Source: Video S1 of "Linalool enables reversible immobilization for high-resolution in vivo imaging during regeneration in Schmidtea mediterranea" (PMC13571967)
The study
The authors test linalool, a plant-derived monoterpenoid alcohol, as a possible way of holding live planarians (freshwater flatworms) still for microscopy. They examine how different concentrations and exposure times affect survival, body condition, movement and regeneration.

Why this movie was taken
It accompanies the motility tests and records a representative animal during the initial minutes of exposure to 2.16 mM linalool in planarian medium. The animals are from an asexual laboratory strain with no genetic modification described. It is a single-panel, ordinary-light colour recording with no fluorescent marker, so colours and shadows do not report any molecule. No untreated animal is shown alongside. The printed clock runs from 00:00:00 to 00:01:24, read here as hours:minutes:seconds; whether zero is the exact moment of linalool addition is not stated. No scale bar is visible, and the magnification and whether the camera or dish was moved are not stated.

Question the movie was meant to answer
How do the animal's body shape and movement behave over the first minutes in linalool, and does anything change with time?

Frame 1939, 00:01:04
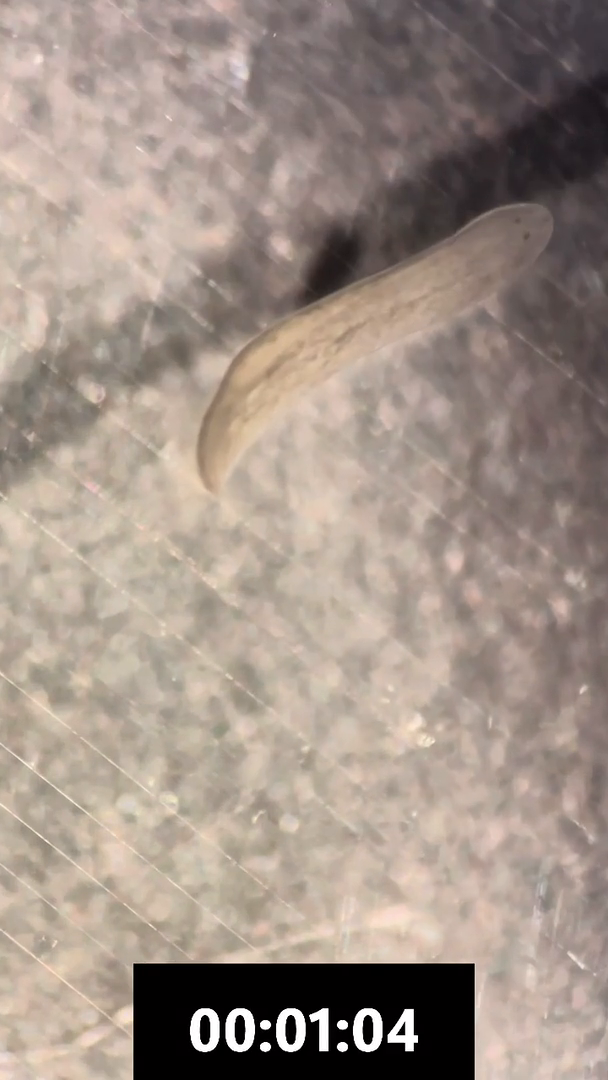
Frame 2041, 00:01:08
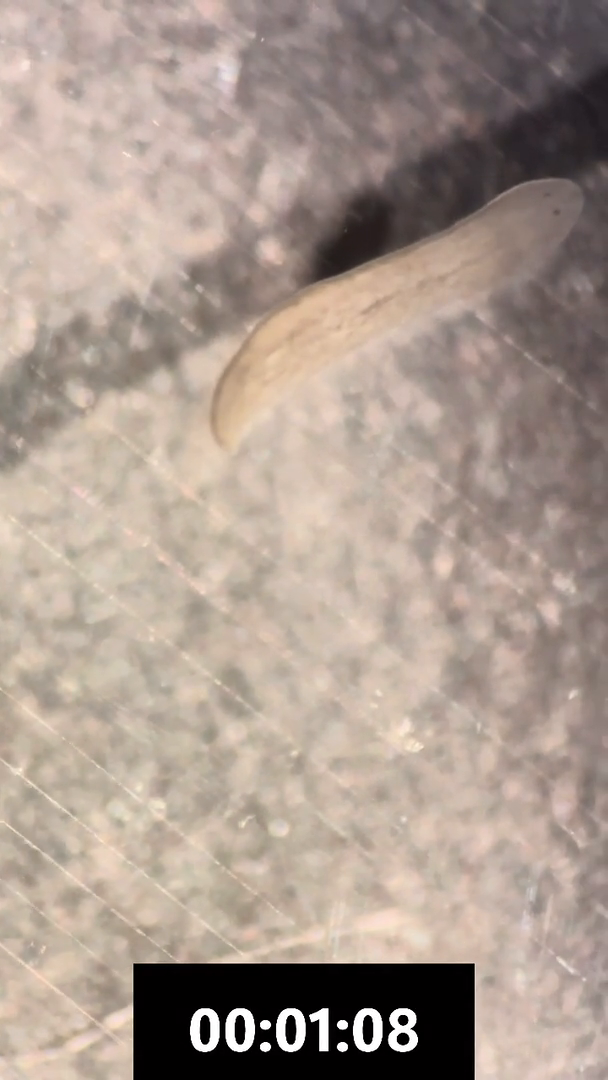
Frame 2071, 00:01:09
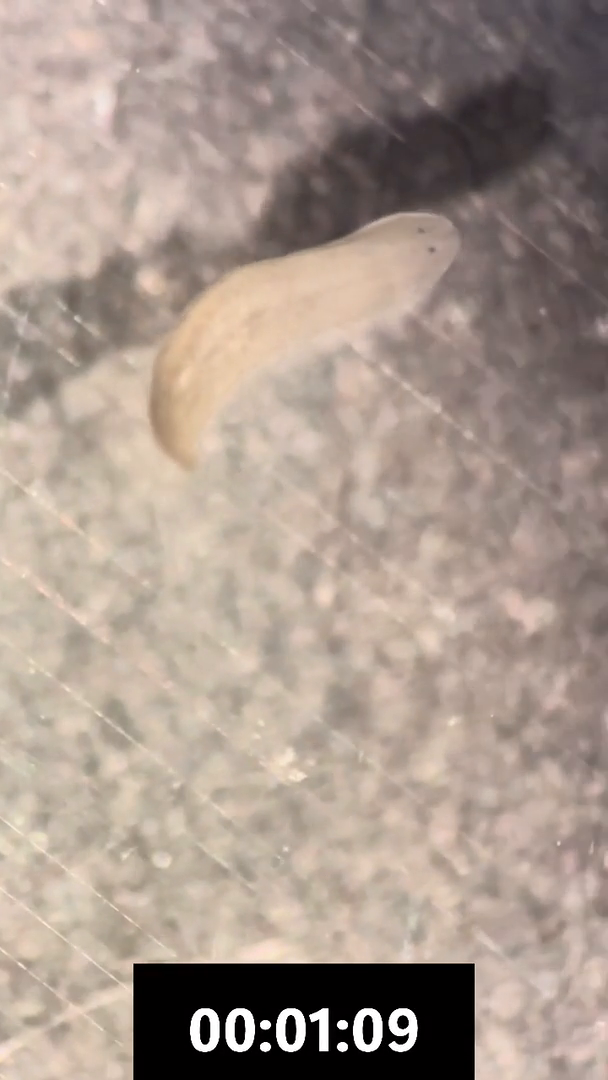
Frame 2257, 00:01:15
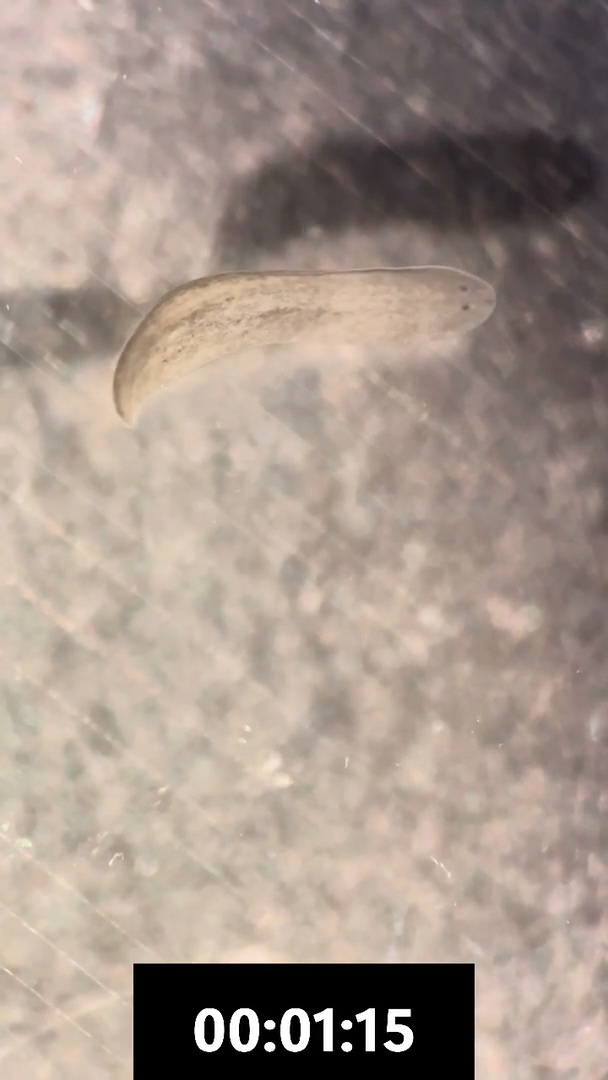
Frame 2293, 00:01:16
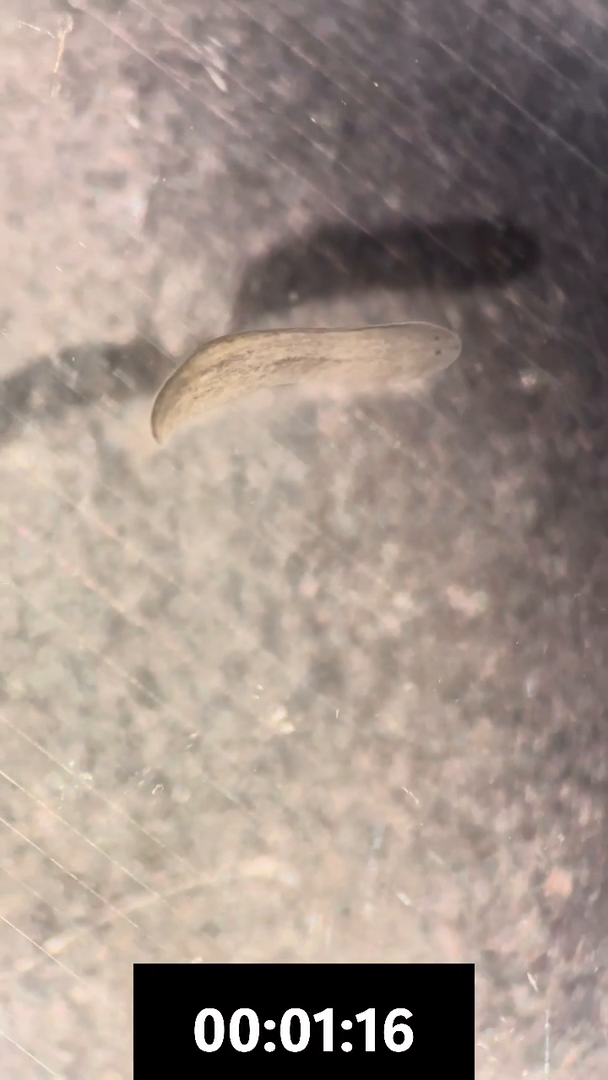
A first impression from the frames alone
The worm may be twisted: head dorsal side up, tail still on its side. Seen: from 1:04 the head is broad with both eyespots showing, yet the tail stays narrow, pointed and bent in the viewing plane toward the same side as when the worm lay on its side. If the side-lying hooks were ventral flexions, rolling the whole body dorsal-up should turn that bend out of view. Inference: only the front may have righted, leaving torsion along the trunk, perhaps from unequal diagonal or regional longitudinal tone. A purely lateral tail bend is the main alternative. Torsion would also reduce tail contact and part of the apparent length.

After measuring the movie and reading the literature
Rolling worm, perhaps belly-up, not clearly twisted
One flatworm going still in linalool lies on its side with its back outward and then seems to keep rolling until mostly its belly faces the camera, so a strong twist between head and tail is not needed to explain the picture, although a slight one cannot be excluded.

The test that would settle this, a side view or a dorsal mark, cannot be made on this movie, and there is one animal, one event and no control. The question was whether, from 1:04, the head is dorsal side up while the tail still lies on its side. The picture described is there: a broad head with two eyespots and a narrow tail bent to the earlier concave side. But the tail has not kept its side-on width. Relative to length it widens 1.5-1.6 times, mid-body 1.9 and head 2.2-2.4. The smaller tail gain counts toward a lag, though a flat head seen edge-on is thinner anyway. No waist or crossing margins appear in the six straightened frames.

The earlier history matters more. At 0:10-0:21 the worm shows a smooth face with a pale pharynx-like streak and brown patches behind the eyes. At 0:21 it turns on its side, and eyes and pharyngeal mark both go to the convex edge for about 20 s. Head and trunk were then aligned, back outward, and the hooks bent toward the belly.

The next roll does not bring that face back. A pale mottled surface enters from the concave edge, and a dark line moves from about 65% to about 37% of the width toward the convex edge, with one step backward. The streak and patches do not return. Late eyes are larger (7 eyes in 4 frames against 3 in 2), but not clearly fainter, and the early ones span few pixels. I infer, at about 55%, that the worm rolled on, roughly as one piece, to a mostly belly-up posture. The order in which the eyes appear fits either direction, no mouth was identified, and the late dark slit does not sit where the early pharynx tip was.

Dorsal-up with a plain sideways tail bend remains at about 20%. A modest tail lag is about 15%: the outer tail is darker in three of three profiled frames, but lighting could do this, and at 1941 the bands match. A large twist is about 5%. Cause was not tested; diagonal fibres exist in this species but nothing here measures their tone.

The paper reports early curling and contraction, and its Fig. S1 shows a curled worm; I found nothing on roll or twist. The nearest paper I opened reports twisting in ethanol-treated planarians. What is left is a weak lead from one worm.

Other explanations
(a) Dorsal-up with an ordinary lateral tail bend and tapered tail, about 20%. For: tapered outline; roughly symmetric dark branches in the tail at 2256; usual reading of two distinct eyespots; eye contrast equal to early frames. Against: early dorsal landmarks do not return and trunk features move outward, opposite to a roll back. (b) Modest graded torsion, the tail lagging by some tens of degrees, on either orientation, about 15%. For: tail/mid-body width ratio falls .97 to .74-.82; outer 40-45% of the tail is dark (brightness 114-164 versus 155-203 on the inner half at 8-14% of length) in 3 of 3 profiled frames while trunk is dark mainly at its rim. Against: uneven light, brighter background at the tail, tail thickness and a flat head being thin edge-on give the same; bands match at 1941. (c) Large torsion as first proposed, 90 degrees or so, about 5%. For: eye-emergence order in the head, read alone, also fits a roll opposite to the trunk. Against: no waist or crossing margins in 6 of 6 straightened frames (one is in full contraction), and no early-type landmarks in the head. (d) Camera artefact as sole cause: rejected, the turn precedes the zoom jump. Remaining about 5%: other postures.

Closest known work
Nearest opened: PMC3001876 (opened by keyword): ethanol-immobilized planarians keep 'stretching and twisting the body, especially the head', and PC2-RNAi worms curl with the tail under the body. Same: residual twisting or curling during immobilization. Differs: ethanol or RNAi, no head-tail roll measured. PMC13571967 (opened): same animal and drug, early curling and contraction. PMC4744845 (opened by keyword): circular, longitudinal, diagonal and inner longitudinal body-wall fibres in S. mediterranea, ventral side generally stronger in flatworms; makes curling or torsion possible, no drug posture. PMC11879593 (opened by keyword): no passage on twist or inversion. PMC6812832 (not opened, abstract opening only): linalool in Hydra. Left as new: only an unproved roll to belly-up in one animal; torsion is not established.

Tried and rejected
Lab b* segmentation failed where the pale head merges with background; outlines traced by hand. Automatic eye sizing: used for both eyes at 321, 1941, 2256, 2441 and one eye at 581 and 2341; at 606, 631, 2146, 2501 it failed and was discarded. My first draft quoted lower late eye contrast; including 581 (.19) removes that difference, so it is withdrawn. Two cast shadows as extra angles: not measured, light directions unknown and tail shadow overlaps or leaves the frame. Edge focus as depth cue: not measured, phone autofocus varies. The dark line's identity (gut branch or flank-belly border) is not fixed; only its movement is used.

